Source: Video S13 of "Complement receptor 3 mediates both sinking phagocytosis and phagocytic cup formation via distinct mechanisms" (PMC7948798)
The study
The authors isolate resident peritoneal macrophages from wild-type or knockout mice, seed them overnight on fibronectin-coated channel slides, add opsonized human red blood cells, and use live spinning disk confocal microscopy to see how macrophages engage the targets, and which receptors and signalling proteins matter.

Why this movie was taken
It belongs to the tests of DAP12 (gene Tyrobp), an ITAM-containing adaptor protein. The macrophage is from a Tyrobp knockout mouse. The red cells carry IgM, which Fcγ receptors do not recognize, and complement C3b/iC3b (from C5-deficient mouse serum). Green: Alexa Fluor 488 anti-F4/80 antibody, a macrophage marker and membrane label. Red: pHrodo Red loaded in the red cell cytosol; it brightens as pH falls. Single panel, apparently an optical section (view type not confirmed). Z-stacks were typically taken every 15 s at 37 °C; no clock is printed. Scale bar 10 µm.

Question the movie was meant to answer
How does a macrophage lacking DAP12 interact with complement-opsonized red blood cells over time, and what do its membrane and the red cells do?

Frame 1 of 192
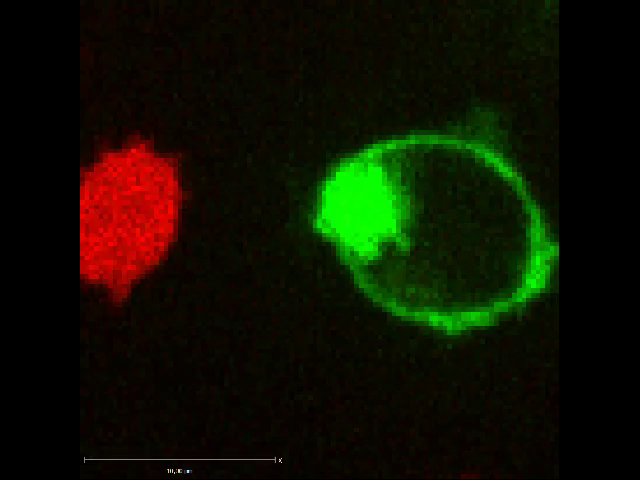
The system is a resident peritoneal macrophage and the complement-coated red cells it may capture and eat. Resident macrophages are known to recognize iC3b mainly through the integrin CR3 (αMβ2), and some also carry CRIg, which binds C3b and iC3b. Bound receptors normally drive actin remodelling, so that membrane wraps the target and seals it into a phagosome, which then acidifies. In other leukocyte work, β2 integrins activate the kinase Syk through ITAM adaptors such as DAP12 and FcRγ. Here DAP12 is missing, so the test is whether capture, wrapping and internalization still proceed. IgM keeps Fcγ receptors out of the recognition step, and C5-deficient serum prevents the membrane attack complex from lysing the targets.

At the start, the macrophage has not engaged the visible red cell: about 7 µm separates them, and no F4/80-labelled protrusion bridges the gap. F4/80 outlines a rounded cell about 12 µm across, with only small membrane projections on its far side. The intense F4/80 mass on the side facing the target is probably internalized antibody or folded membrane; without contact, it cannot be called a phagocytic cup. The red cell is intact and retains its cytosolic pHrodo, whose signal now serves as the pre-uptake baseline. Its pointed outline suggests mild crenation.

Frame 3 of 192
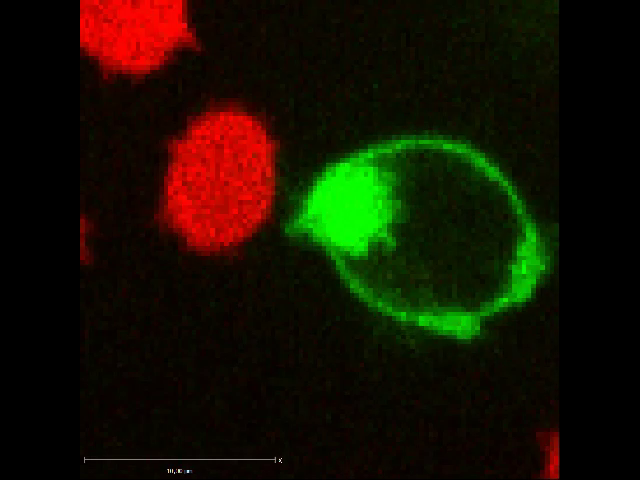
The targets are arriving, and the macrophage is beginning to reach toward one. A red cell now lies within about 1 µm of the macrophage, and others have entered the field. Red cells cannot crawl, so settling or fluid flow probably carried them in, within a single imaging interval of about 15 s. Whether the nearest is the cell seen earlier is uncertain.

On the side facing it, the macrophage has pushed out a small F4/80-labelled point, about 1–1.5 µm long, with faint membrane signal in the remaining gap. This is probably an actin-driven ruffle or filopodium, which would bring complement receptors such as CR3 closer to iC3b. Membrane folds have also thickened on the lower and far sides, so the protrusion may be ordinary surface probing rather than a response to the target. Surface remodelling, at least, continues without DAP12.

No firm attachment or cup is visible. The red cell is smooth and intact, and its pHrodo remains near baseline, as expected before uptake.

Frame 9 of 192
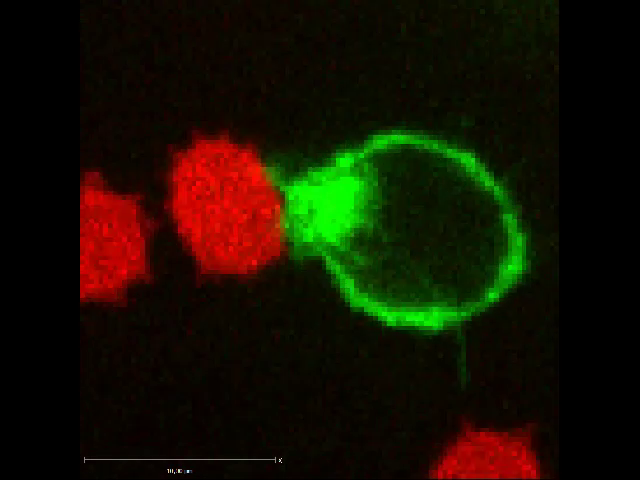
The macrophage has now made contact with the nearest red cell and is broadening that contact, so DAP12 is not needed for this first step. The two surfaces met within about 15 s. Over the next 15 s the small pointed protrusion gave way to a blunt front pressed against the target, with a thin F4/80-labelled membrane lip starting along one flank. CR3 binding iC3b and local actin assembly probably drive this, though the frames show neither. The F4/80-rich mass has shifted about 1 µm toward the contact and the cell narrows behind it, suggesting the body is polarizing toward the target.

On its lower side, the macrophage replaced short ruffles with a thread about 3 µm long, pointing toward another red cell but ending about 2 µm short. It is probably a filopodium, possibly a strand left as the ruffles withdrew.

Most of the red cell remains uncovered and undented, and its pHrodo shows no sustained rise: this is contact, not uptake.

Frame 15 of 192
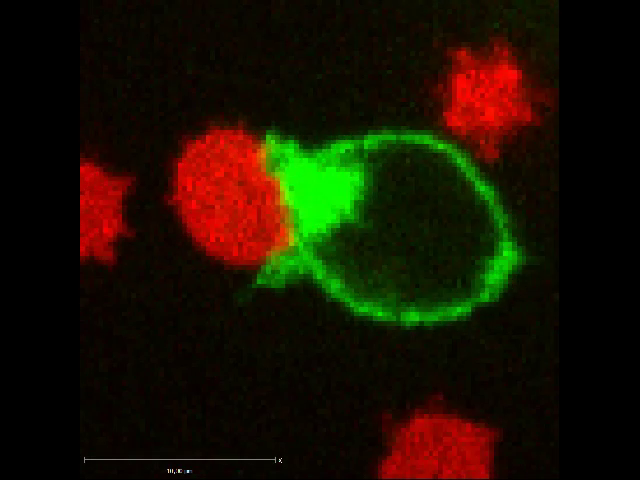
The macrophage is turning contact into a shallow phagocytic cup over about 30 s, so cup formation can begin without DAP12. F4/80-labelled membrane now spans about 6–7 µm of the red cell's near face, up from roughly 4 µm. It has advanced along both flanks, with lips at either edge, and the target's near face looks flattened. The F4/80-rich mass has broadened against the contact, perhaps as folded membrane gathered there. Actin polymerization probably drives the lips as successive CR3–iC3b bonds form; FcRγ might supply the missing ITAM signal, but neither is visible.

The lower thread has disappeared without capturing its target, by retracting or leaving the optical plane. A crenated red cell has arrived beside the upper far side, but no membrane is rising around it yet.

The engaged target remains mostly uncovered, with no sustained pHrodo rise.

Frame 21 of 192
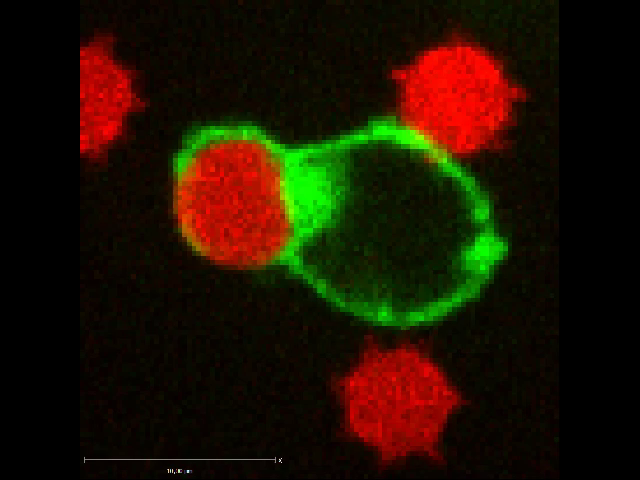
The DAP12-deficient macrophage has wrapped its first target almost completely in this plane, within about 30 s. The upper lip did most of the work: in roughly 15 s it threw a thin membrane sheet about 6 µm over the red cell, partly arched clear of its surface, then thickened and drew tight. Fainter F4/80 now follows the far side, while the lower lip stayed short. That order suggests an actin-driven ruffle that reached over and then adhered, so my earlier bond-by-bond picture fits this lip poorly. Such speed could also mean that part of the sheet swept in from another plane. Classic accounts have complement-coated targets sinking in, with only occasional ruffles resembling small incomplete cups (PMC8191298), so this much wrapping is notable.

The F4/80-rich mass shrank meanwhile, perhaps as folded membrane was spent on the cup.

The second red cell has attached to the upper far side, where the macrophage's membrane thickens and a small lip rises.

The wrapped cell's pHrodo has not risen, so neither sealing nor acidification is established.

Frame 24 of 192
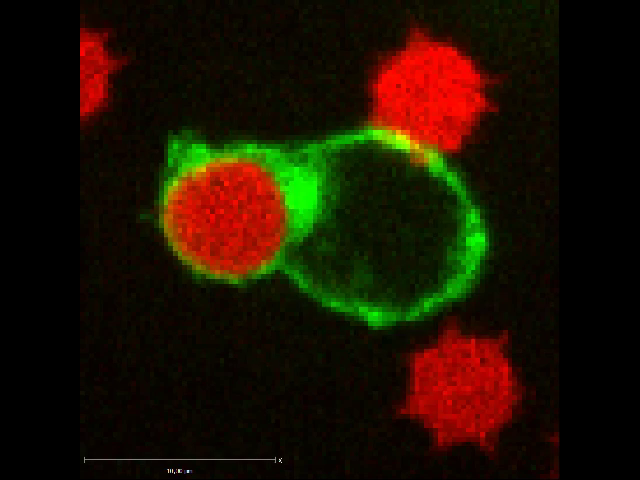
The DAP12-deficient macrophage has closed the ring around its first target in this plane, only about 30 s after the upper sheet first appeared over it. F4/80-labelled membrane now also follows the target's lower face, which was largely bare, and the red cell has rounded, losing its flattened near face. Membrane probably now grips it more evenly on all sides, though a turn of this deformable cell could contribute. On the upper outer edge, surplus membrane stands up as a ruffle about 1 µm high, probably the leftover lip folding back. Closure above and below this plane is unknown, and pHrodo has not risen, so a sealed, acidifying phagosome is not established.

The second red cell remains attached as the macrophage shifts, over a broad contact about 3–4 µm wide, but its small lip has not advanced. The lower red cell drifted about 3 µm sideways without being captured, despite passing within a micrometre: proximity alone did not hold it.

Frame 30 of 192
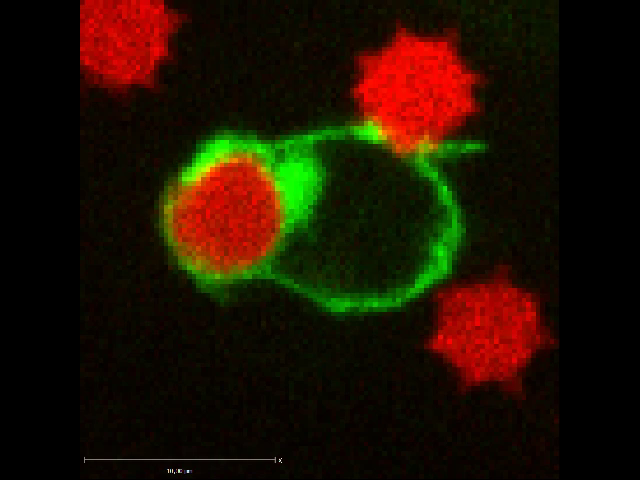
The DAP12-deficient macrophage is tightening around its first target and pulling its body up behind it. The surplus ruffle on the upper outer edge has collapsed onto the red cell as a thick F4/80-labelled crescent, and the target is flattened beneath it and slightly narrower. Actomyosin contraction probably squeezes it, though rotation or a shift in focal plane could contribute. A second small ruffle rose below the target, then shrank, so the closed ring keeps remodelling. The macrophage's far edge has advanced about 1.3 µm toward the target. pHrodo has not risen, leaving sealing and acidification unproven.

The second red cell moves with the macrophage, so its attachment holds. Its base now sits in a shallow dent between two lips. On the outer side, a membrane knob lengthened into a thin projection about 3 µm long, but it points past the target rather than curving over it.

The lower red cell touched or nearly touched the macrophage, then moved aside without provoking a lip.

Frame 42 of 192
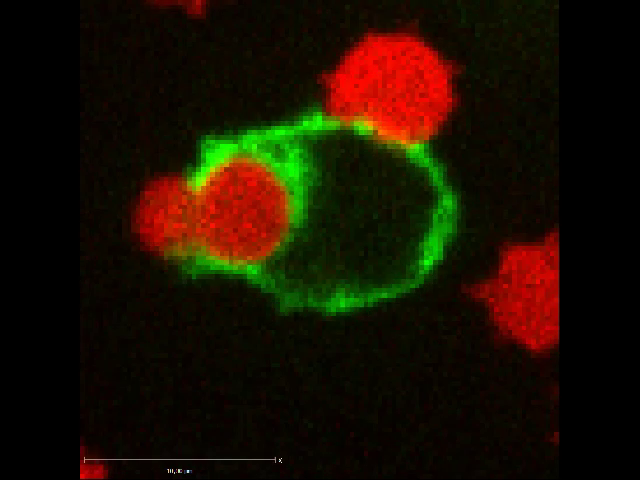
The DAP12-deficient macrophage is squeezing its first target into a dumbbell over about a minute. The part inside the cup has lost about a fifth of its cross-section and is now roughly 5.5 µm across, while a lobe has grown steadily on the outer side and projects about 3 µm past a waist, nearly 4 µm wide, between the F4/80-labelled lips. The cup rim probably contracts, perhaps through actomyosin, and pushes the soft cell out through an unsealed opening. Macrophages are known to constrict soft targets, even into dumbbells, during Fc receptor phagocytosis (PMC8585483). A second red cell sliding in from another plane is possible, and the two parts together show slightly more area than the whole did, but gradual growth beside a shrinking inner part favours one deformed cell. pHrodo shows no clear rise in either part.

The closed ring was therefore not a sealed phagosome, and its faint outer membrane has largely gone.

The F4/80-rich mass has thinned into a looser network, perhaps supplying surface membrane.

At the second target, the macrophage has withdrawn its thin projection and broadened contact to about 5 µm, without wrapping. The lower red cell touched again, then drifted free.

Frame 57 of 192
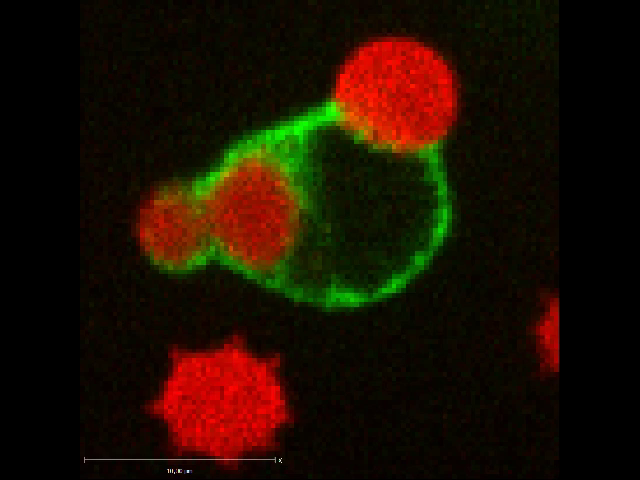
Over about 75 s, the DAP12-deficient macrophage squeezed out more of its first target, then began to engulf the lobe. In the first 30 s the lobe's cross-section grew by about half, to roughly 4.4 µm across, as the waist narrowed to about 3.5 µm. The lower lip then extended along the lobe's underside, and F4/80-labelled membrane now cups much of that face, with a fainter layer on top. Constriction and wrapping therefore seem to work in turn: probably actomyosin tightens the rim while actin assembly carries fresh lips over exposed iC3b. The lobe's latest shrinkage and a sharp pHrodo dip in both parts come in a single image with more F4/80 haze over the target, so a focal shift explains them best. The outer tip remains largely bare, with no sign of acidification.

A faint pHrodo-positive spot under 1 µm across appeared inside the macrophage beside the inner part about 15 s before this image; it could be a fragment or an out-of-plane edge.

The second target now sits in a rounded dent about 0.5 µm deep, beneath one raised edge, with little lateral wrapping. It has lost its spikes while free cells nearby keep theirs, perhaps because adhesion tenses its membrane. This looks closer to the classic "sinking" mode.

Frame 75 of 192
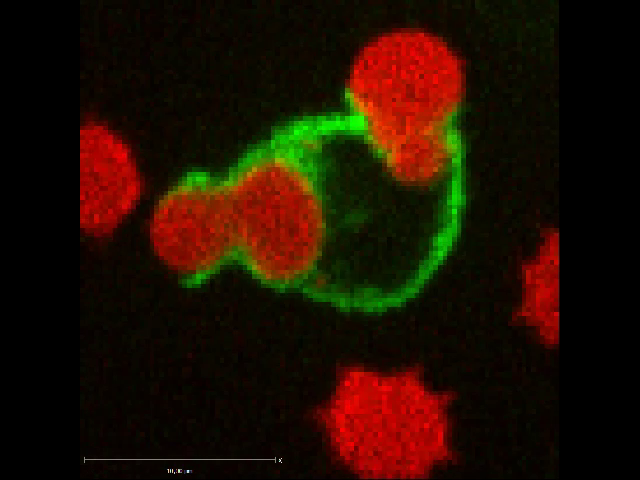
The DAP12-deficient macrophage is now squeezing its second target, over about 90 s. The dent deepened slowly, then an F4/80-labelled lip rose on one flank and folded outward as a ruffle. As that lip settled back against the red cell, a lobe pushed into the macrophage and grew to about 3 µm across, leaving a waist near the rim. Actomyosin contraction at the rim, with receptors holding the inner part, is a plausible cause; rotation or a focal shift could contribute. Passage through a narrow rim in an hourglass shape is itself described for sinking uptake (PMC8191298), so this still fits that mode; the ruffled lip is what departs from it.

At the first target, wrapping has not progressed. The lower lip withdrew, then re-extended clear of the lobe, while the outer tip stayed bare. The waist held near 3 µm and the lobe and inner part kept their sizes through most of the interval, so the rim grips without moving contents either way. The phagosome remains open here.

A small pHrodo-positive spot persists inside the macrophage beside the first target. It could be a pinched-off fragment, but its origin was not seen. Neither target has brightened.

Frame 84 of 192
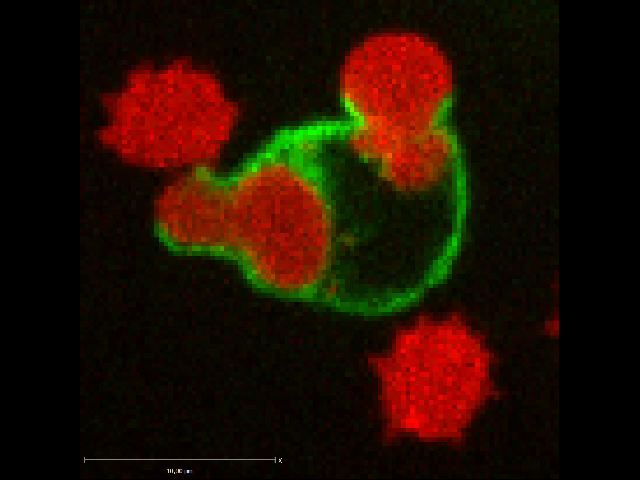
The DAP12-deficient macrophage has resumed wrapping its first target and begun to move it inward, over about 45 s. The lower lip, which had stood clear, settled onto the lobe's underside and then curled around its lower outer corner, leaving only part of the tip bare in this plane. Readhesion to iC3b followed by actin-driven extension would fit. The lobe has lost about a third of its cross-section while the inner part gained about a fifth, so contents are probably moving inward; such opposite changes are hard to explain by the focal wavering in between. My earlier stalled wrapping was therefore a pause.

At the second target, the inner part has widened and become two-humped beneath a waist of roughly 3.5 µm, with F4/80-labelled lips on both flanks. The macrophage probably holds the rim tight while more of the soft cell spreads inside, although rotation could contribute.

An F4/80-labelled spot deeper in the cell, with little pHrodo at first, became pHrodo-positive. It may be a vesicle carrying a red cell fragment as it acidifies, though a second vesicle entering the plane would look the same.

A drifting crenated red cell now touches or nearly touches the first cup's short upper lip; capture is unproven. Neither target shows a pHrodo rise, so bulk acidification remains undetected.

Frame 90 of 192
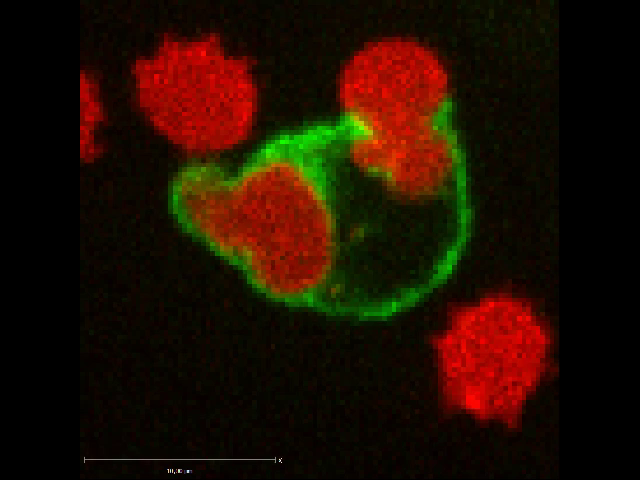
The DAP12-deficient macrophage has extended its cup around the first target's outer lobe and is drawing the lobe in, all within about 30 s. In the first half, the lower lip swept over the tip and F4/80-labelled membrane reached the lobe's upper face. Then the tip retreated by nearly 1 µm, the lobe tapered, and the lower waist straightened while the inner part enlarged slightly. Actin extension followed by actomyosin tightening could push the soft cell inward, though a focal shift could exaggerate the lobe's shrinkage. F4/80 is diffuse over the upper lobe, perhaps a tilted sheet, and a notch remains there. An earlier closed ring reopened, and pHrodo has not risen, so sealing is still unproven.

At the second target, the inner lip has shortened and thickened beside a persistent waist, without further wrapping.

The upper free cell still lies against or close to the newly covered lobe, having slid along it. The lower one passed close to the macrophage and then drifted off, uncaptured.

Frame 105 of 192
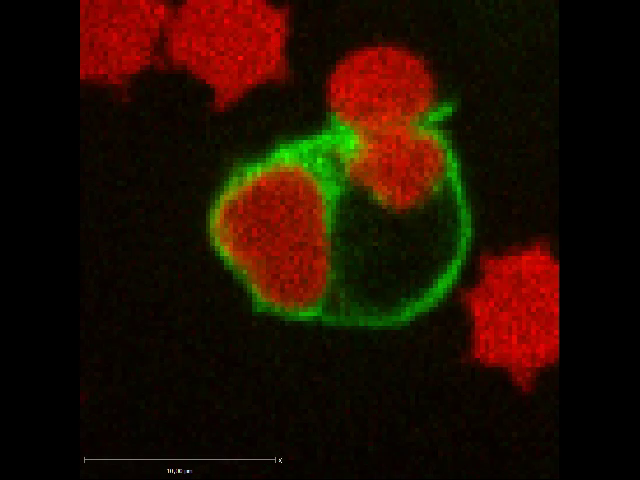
The DAP12-deficient macrophage has pulled its first target into one compact body over about 75 s. The outer lobe emptied first: within 15–30 s its contents moved inward and the inner part broadened, leaving a largely empty F4/80-labelled flap. The flap then collapsed onto the target, so the outer edge now lies about 2 µm further in. Outward membrane motion thus gave way to retraction, probably by actomyosin, with the waist no longer restricting the soft cell. Simultaneous broadening of the inner part argues against focal shift alone. F4/80 now rings the target, but only one layer is resolved on its outer side, and pHrodo remains dim, so sealing and acidification are unproven.

The second target's inner part has rounded and sits about 0.7 µm deeper beneath a persistent waist. One lip has become a 2 µm projection pointing away, so squeezing is outpacing wrapping there.

The upper free cell detached. The lower one touched briefly, then drifted off. The small internal spot has faded or left the plane.

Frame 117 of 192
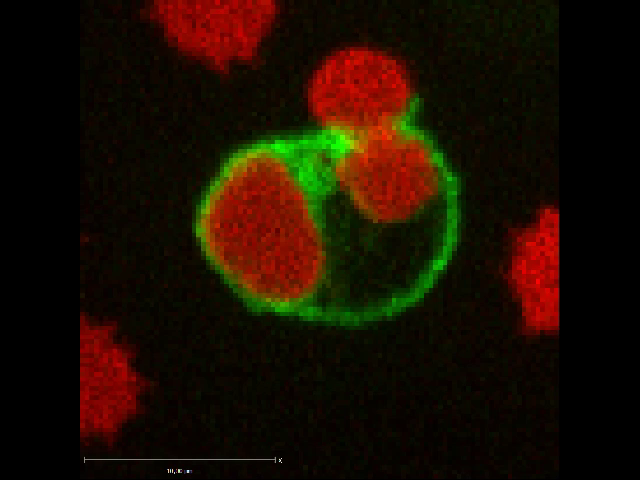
The DAP12-deficient macrophage is letting its first target settle into a compact oval while it keeps its grip on the second, over about a minute. The first target's flattened lower outer side filled out, it widened by roughly 0.5 µm, and the F4/80-labelled outer border became smooth as the leftover membrane corner disappeared. Local contraction has probably relaxed after the flap's retraction, letting the elastic red cell fill out. F4/80 still surrounds it in this plane, but sealing is unresolved, and pHrodo lies within the range of the free cells, with no sign of acidification.

At the second target, the projection that pointed away first shortened into a knob, then re-extended about 1.5 µm along the outer lobe's flank. The waist narrowed only slightly, from about 3.4 to 3 µm; the inner part enlarged by about a tenth but the outer lobe did not shrink. Actomyosin could be holding the rim while actin-driven lip extension resumes, though rotation could contribute, and clear inward transfer is not shown. The lip's reorientation suggests that wrapping may be resuming, but most of the outer lobe is bare.

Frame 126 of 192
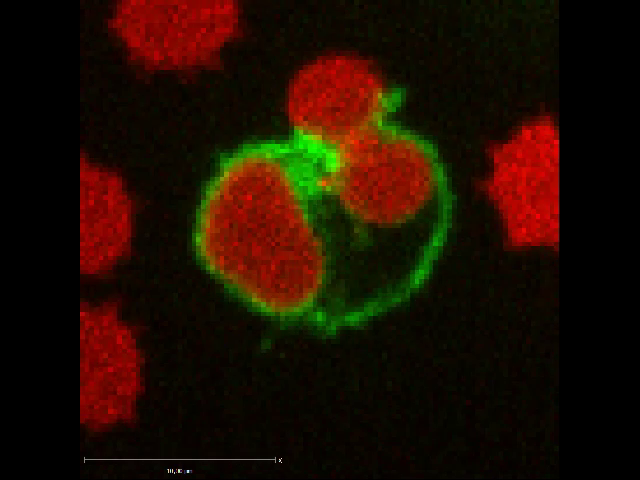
The DAP12-deficient macrophage is still trying to wrap its second target, but over about 45 s the new lip advanced and then partly peeled away. For the first 30 s, the F4/80-labelled lip lengthened from about 1.5 to 2–2.5 µm along the outer lobe's flank; its tip then thickened and folded outward. Actin-driven extension without firm adhesion to iC3b at the tip would explain this. The outer lobe tilted by about 1 µm toward the first target and looks slightly narrower, while the inner part became rounder without clearly growing. The waist persists at about 3 µm, so the rim still holds the cell, but tilting could account for the lobe's narrowing and I cannot claim more inward transfer.

The macrophage's lower far border flattened inward by about 0.5 µm, perhaps through cortical contraction or withdrawal of membrane.

The first target remains ringed by F4/80 and changed only slightly in shape. Neither target's pHrodo has risen, so acidification remains undetected.

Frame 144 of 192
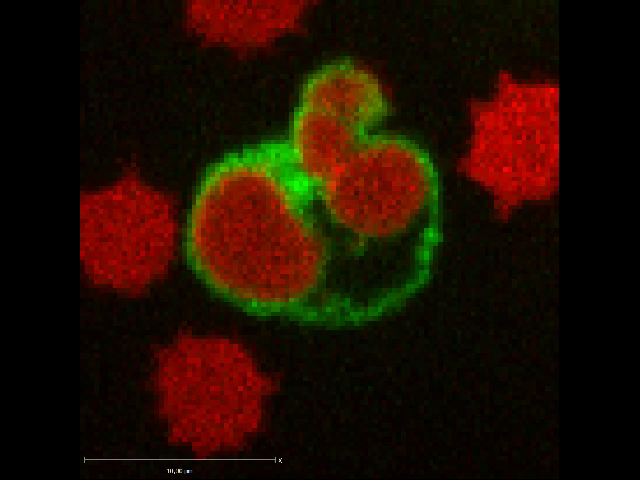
The DAP12-deficient macrophage has wrapped most of its second target's outer lobe and is now squeezing it, all within about 90 s. The peeling lip settled back along its flank in the first 30 s, so its retreat was only temporary. F4/80-labelled membrane then climbed the opposite flank and reached the top by about 45 s. Narrowing came next: the lobe bent around a notch pressed into one side, and the part near the rim shrank from roughly 5 to 3 µm wide while the inner part enlarged slightly. Actin-driven wrapping followed by actomyosin squeezing would move contents inward, repeating the order seen at the first target, though tilting could exaggerate the narrowing. F4/80 is diffuse over the tip, perhaps a tilted sheet, so closure is unproven.

A faint pHrodo-positive spot appeared beside F4/80 signal just beneath the second target's inner part; it may be a small vesicle or fragment.

The first target has shortened and become rounder inside its F4/80 ring, as if elastic recoil continues. Neither target's pHrodo has risen. A free red cell drifted to within about 0.5 µm of the first target's outer border without provoking a lip.

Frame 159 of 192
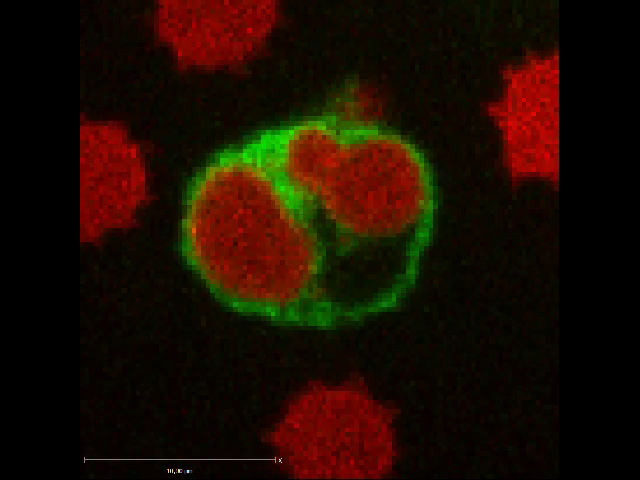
The DAP12-deficient macrophage has pulled most of its second target below its outer border over about 75 s, repeating the sequence seen at the first. The outer tip lost much of its pHrodo within about 30 s, leaving an F4/80-labelled flap that sank more slowly. The part near the rim then slid inward by nearly 1 µm and rounded to about 2.5 µm, still joined to the larger inner part, and F4/80 closed into a smooth border over both. Actomyosin retraction of the wrapped lobe would fit, but the inner part did not clearly enlarge, so some contents may have moved out of plane.

A faint pHrodo-positive remnant, about 1.5 µm across, became distinct beyond the flap and then dimmed. It may be an uncovered tip still connected out of plane, or a pinched-off fragment; no severing is visible.

The first target barely changed. Neither target's pHrodo rose, so sealing and acidification remain unproven. The neighbouring free red cell drifted away uncaptured.

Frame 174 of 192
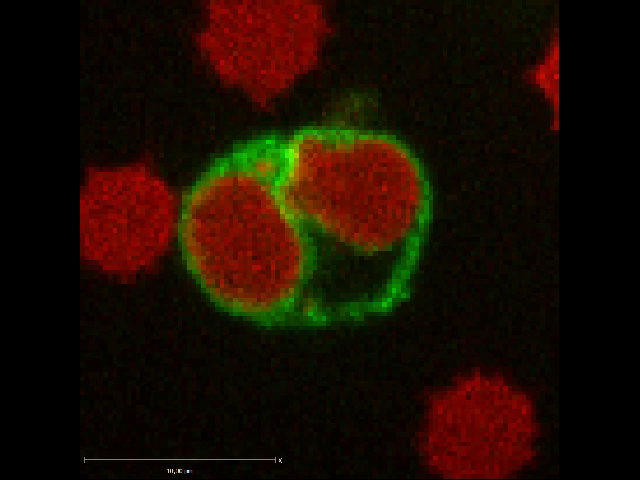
The DAP12-deficient macrophage is letting its second target settle into one compact body, much as the first did. Over about 75 s the waist widened steadily, and the small outer part merged with the inner one, leaving a shallow notch under a continuous F4/80-labelled border. The lower end of the red cell also pushed about 0.7 µm deeper, narrowing the F4/80-poor interior, which may contain the nucleus. Relaxing rim constriction and elastic recoil of the red cell would explain this, though rotation could contribute.

The pHrodo-positive remnant beyond the border faded, leaving a faint F4/80-labelled flap, so whether it was severed remains unknown. A spot under 1 µm across brightened within about 45 s in the F4/80-rich region between the targets and now outshines both main bodies. So small an object should look dimmer than a whole red cell unless its pHrodo is concentrated or at lower pH, so an acidifying fragment is a plausible reading, although its origin was not seen.

The first target stays ringed, and the pHrodo of neither main body has risen, so bulk acidification remains undetected. A free red cell now touches or nearly touches the macrophage beside the first target, but no lip has formed.

